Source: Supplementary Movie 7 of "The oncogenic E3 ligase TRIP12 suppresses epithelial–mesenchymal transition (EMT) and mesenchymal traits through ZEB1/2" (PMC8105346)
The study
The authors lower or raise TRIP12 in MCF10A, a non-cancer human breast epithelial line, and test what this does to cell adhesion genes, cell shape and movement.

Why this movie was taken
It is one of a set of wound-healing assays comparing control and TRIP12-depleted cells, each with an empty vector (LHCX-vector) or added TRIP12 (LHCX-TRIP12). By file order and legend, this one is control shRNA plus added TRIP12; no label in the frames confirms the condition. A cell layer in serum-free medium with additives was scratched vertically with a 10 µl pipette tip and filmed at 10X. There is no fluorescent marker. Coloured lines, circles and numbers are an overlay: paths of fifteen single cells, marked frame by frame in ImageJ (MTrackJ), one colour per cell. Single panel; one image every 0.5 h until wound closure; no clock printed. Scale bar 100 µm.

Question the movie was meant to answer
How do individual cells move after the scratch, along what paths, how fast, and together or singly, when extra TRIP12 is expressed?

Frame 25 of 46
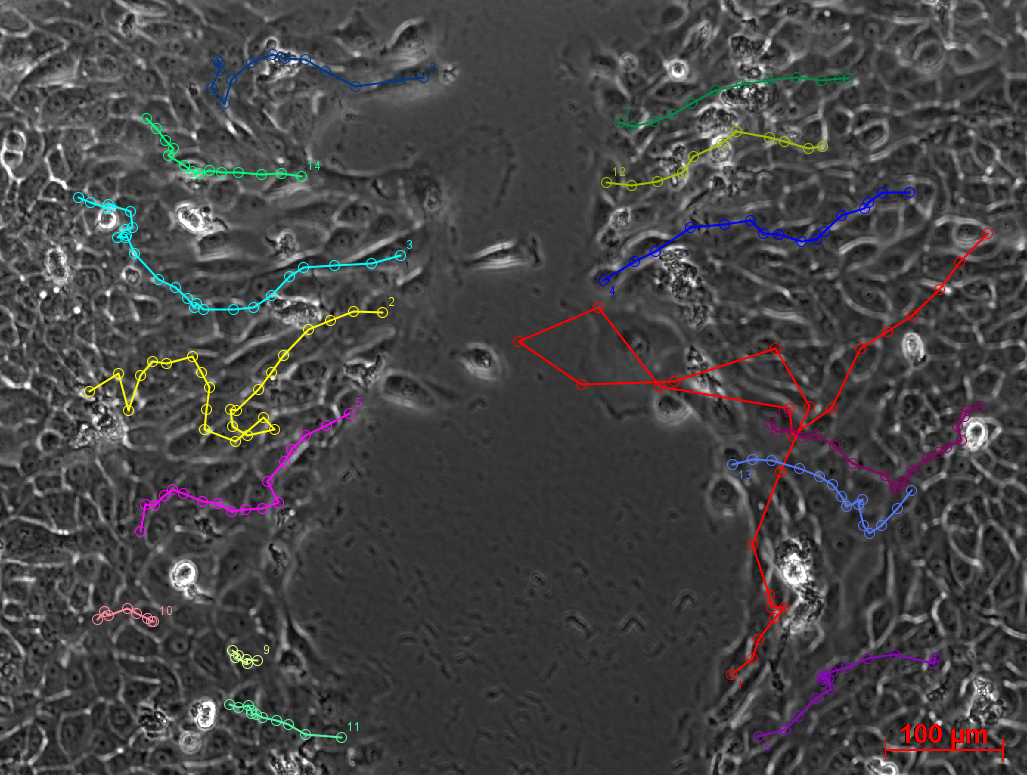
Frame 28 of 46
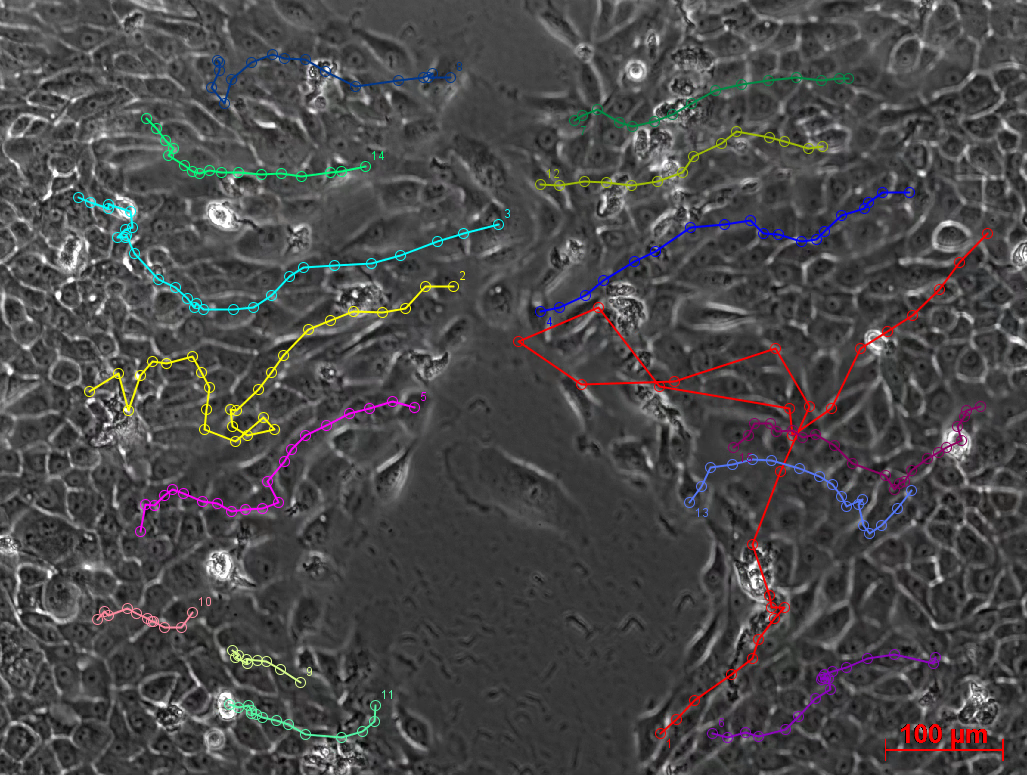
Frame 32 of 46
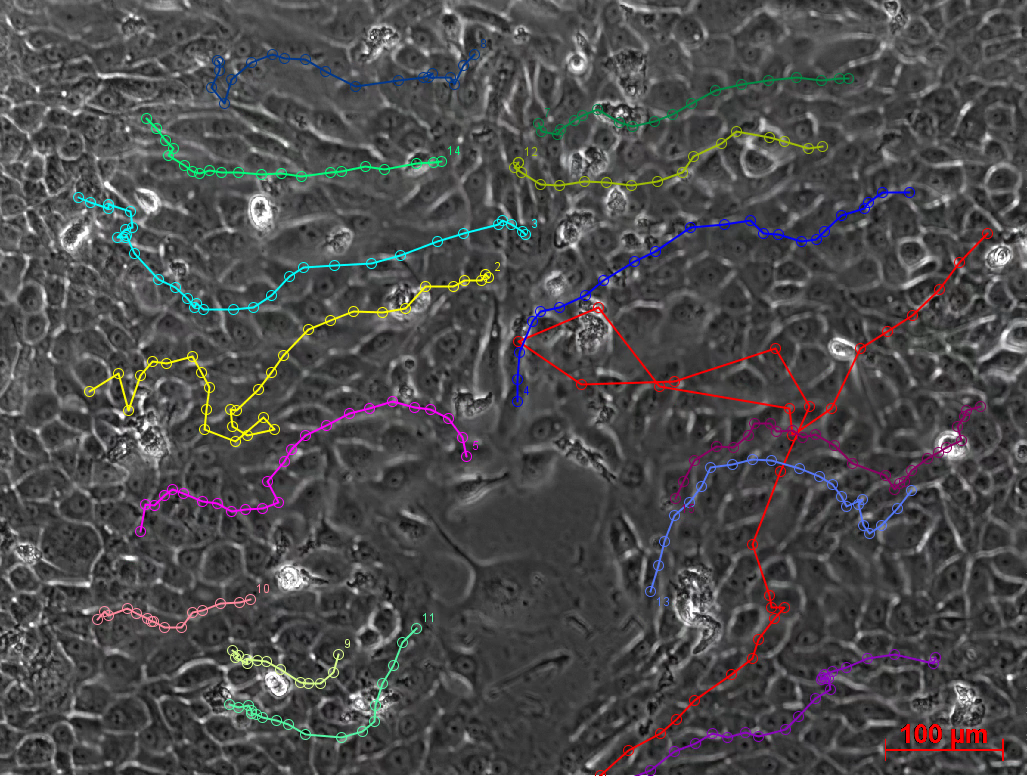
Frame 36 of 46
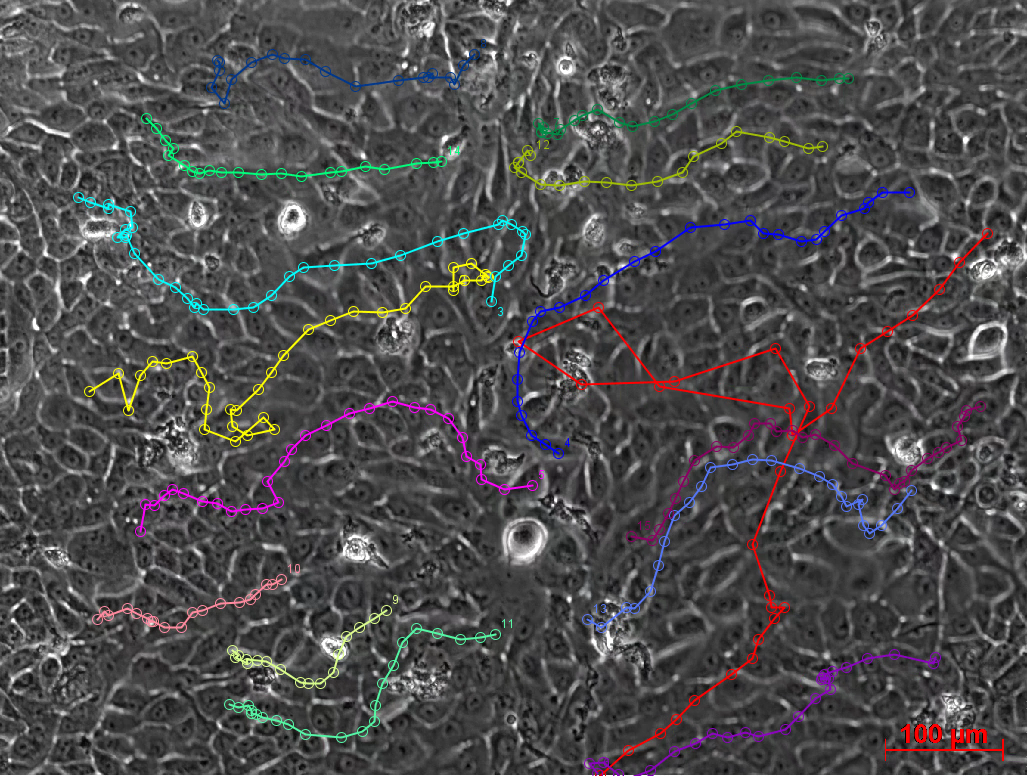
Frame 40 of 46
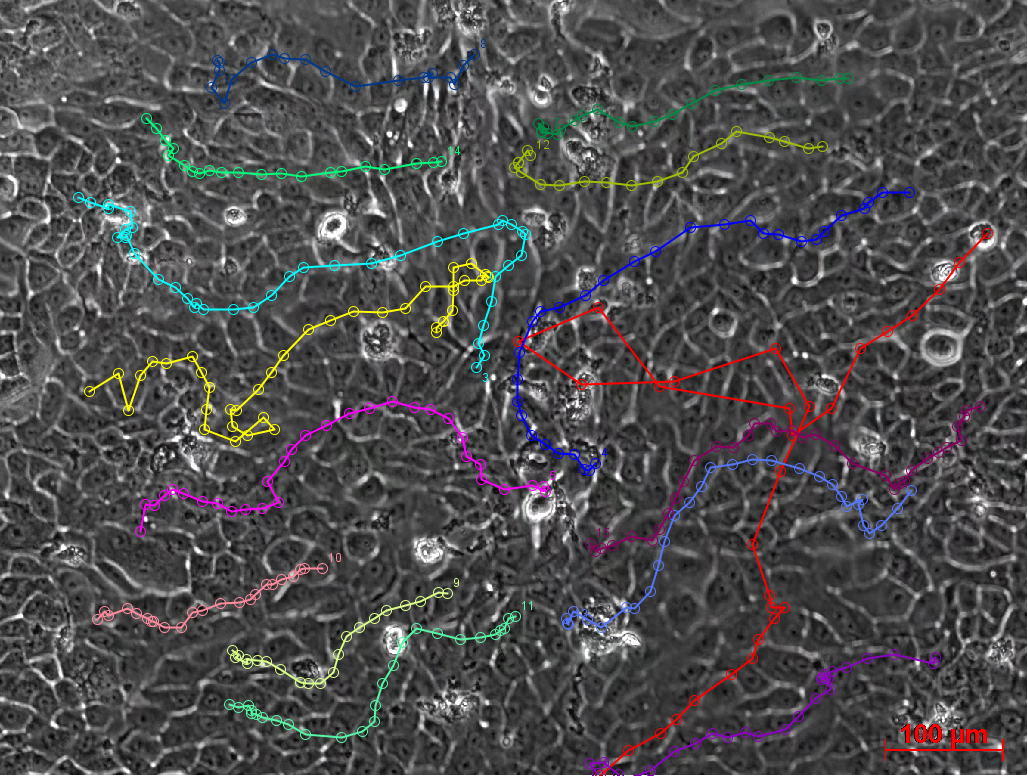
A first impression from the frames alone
A wandering cell covers the last hole, stays a large sphere for about 2.5 h, then respreads as one large cell. Seen: the broad cell reaches the opposite front, leaves it, spreads over the lower gap, then pulls in to a smooth phase-bright sphere at the closure site. It stays round through about frame 41 and widens into a single large oval by frames 43-46, with no visible daughters. Identity through rounding is likely, not certain. Established: mitotic rounding in epithelial cells is usually much shorter, and prolonged mitotic arrest can end in slippage to one tetraploid cell. Inference: mitotic slippage or failed cytokinesis, or temporary loss of adhesion under crowding. The first is of special interest because earlier notes cite TRIP12 overexpression disturbing mitosis in HeLa cells.

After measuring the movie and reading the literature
Wound-crossing cell rounds up, then flattens again undivided
One large cell that wandered across a healing wound balled up for about three hours as the last hole closed and then flattened again with no visible division; loss of grip is more likely than a failed division but the movie cannot prove it, and long rounding also occurs in a cell without added TRIP12.

What cannot be settled comes first. Deciding between a failed division and simple loss of grip needs a DNA or nuclear label and faster imaging, which these files lack. I tested whether phase contrast could stand in: among twelve short-rounding events, seven form a visible pair, yet none shows an unmistakable chromosome plate while round. Seeing no plate in our cell therefore says nothing.

What is seen holds, in one cell of one recording. A broad cell leaves the left front, crosses to the right, leaves again and stretches over the lower gap. As the gap closes it releases its long tail, recoils about 50 um and rounds up, then flattens with no visible daughter. Movie 3 is the same recording without overlay, so it gave detail but no repeat. The cell is fully round in frames 36 to 41, between 2.5 and 3.5 hours. A nucleolus in a pale halo follows the cell from frame 28 into the half-retracted shape at frame 35; one large step leaves some doubt.

Loss of adhesion or squeezing out at closure is my preferred account, at 65%. Timing, tail release, the nucleolus at frame 35 and a ring-like body in three round frames favour it; the ring was not seen in the round frames of the dividing cells or in two long-rounded comparison cells, and may be a vesicle. Against it, a vector cell that did divide drew in just as ours did one frame before rounding. Mitotic slippage stays possible at 15-20%. The rounding is longer than in the seven visible divisions (one or two round frames each), so ordinary mitosis does not fit. The cell was already very large, so its final size does not show new tetraploidy.

Nothing ties this to TRIP12. One vector cell stays round about 7 hours and then elongates singly, and one TRIP12-depleted cell stays round at least 6.5 hours before flattening, with less certain identity. Two of three independent movies thus show long rounding with return; frequencies were not compared, because automatic counts are contaminated by debris.

The source paper reports tracks, speeds and dislodged-cell counts and not this event. Interphase rounding that resembles mitosis and rounded cells rejoining an epithelium are published. TRIP12 overexpression in HeLa made 22 of 30 cells die instead of dividing, a different outcome. Only the setting is new: one wound-crossing MCF10A cell. Its main use is as a caution against reading long rounding in phase contrast as mitotic arrest.

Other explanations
Mitotic arrest with slippage or failed cytokinesis, giving one tetraploid cell: about 20%. For: draws in like a dividing cell, 6 round frames against 1-2 in 7 of 7 visible divisions, single large cell after. Against: ring-like body during rounding, onset tied to closure; the cell was already very large before rounding. Untested: DNA content, nuclear number.
Division with a hidden daughter: about 8%. Debris touches the cell f39-43; no pair seen f39-46.
A different cell replaces the wanderer at f34-35: about 5%. For: 50 um jump. Against: matching nucleolus and granular patch.
Dying cell: under 3%; it respreads.
TRIP12 effect: not supported; n = 1 here, and at least one vector cell stays round longer. Frequencies by condition are untested.

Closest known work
PMC10165398 (passages read), nearest: partial loss of adhesion rounds interphase HeLa cells so that they superficially resemble mitotic cells; detached cells can respread. Differs: enzyme-triggered, minutes, no wound.
PMC8496789 (passages read): rounded zebrafish periderm cells in a myoVb mutant are retained and reintegrated. Differs: embryo, mutant, many cells.
PMC6972862 (passages read): after TRIP12 overexpression in HeLa, 22 of 30 cells do not divide and die when mitosis should occur. Differs: death, not a surviving single cell, in the passages read.
PMC9856375 (abstract only): TRIP12 and mitotic exit under Taxol.
PMC11378474 (abstract only): review of crowding and live extrusion.
Left as new: only the setting, one MCF10A wound-crossing cell rounding at gap closure and respreading.

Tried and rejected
Absence of a metaphase plate was dropped as evidence after its positive control failed. The automatic bright-ring detector picks up dead cells and debris and split this very event in two, so its counts are not used to compare conditions; only eye-checked strips are. Radial fit failed at f42 and is disturbed at f39. Nuclear number after respreading could not be scored. An apparent nucleolus at f44 is too faint to rely on. Searches for MCF10A mitotic duration and re-entry of round cells found nothing directly usable.

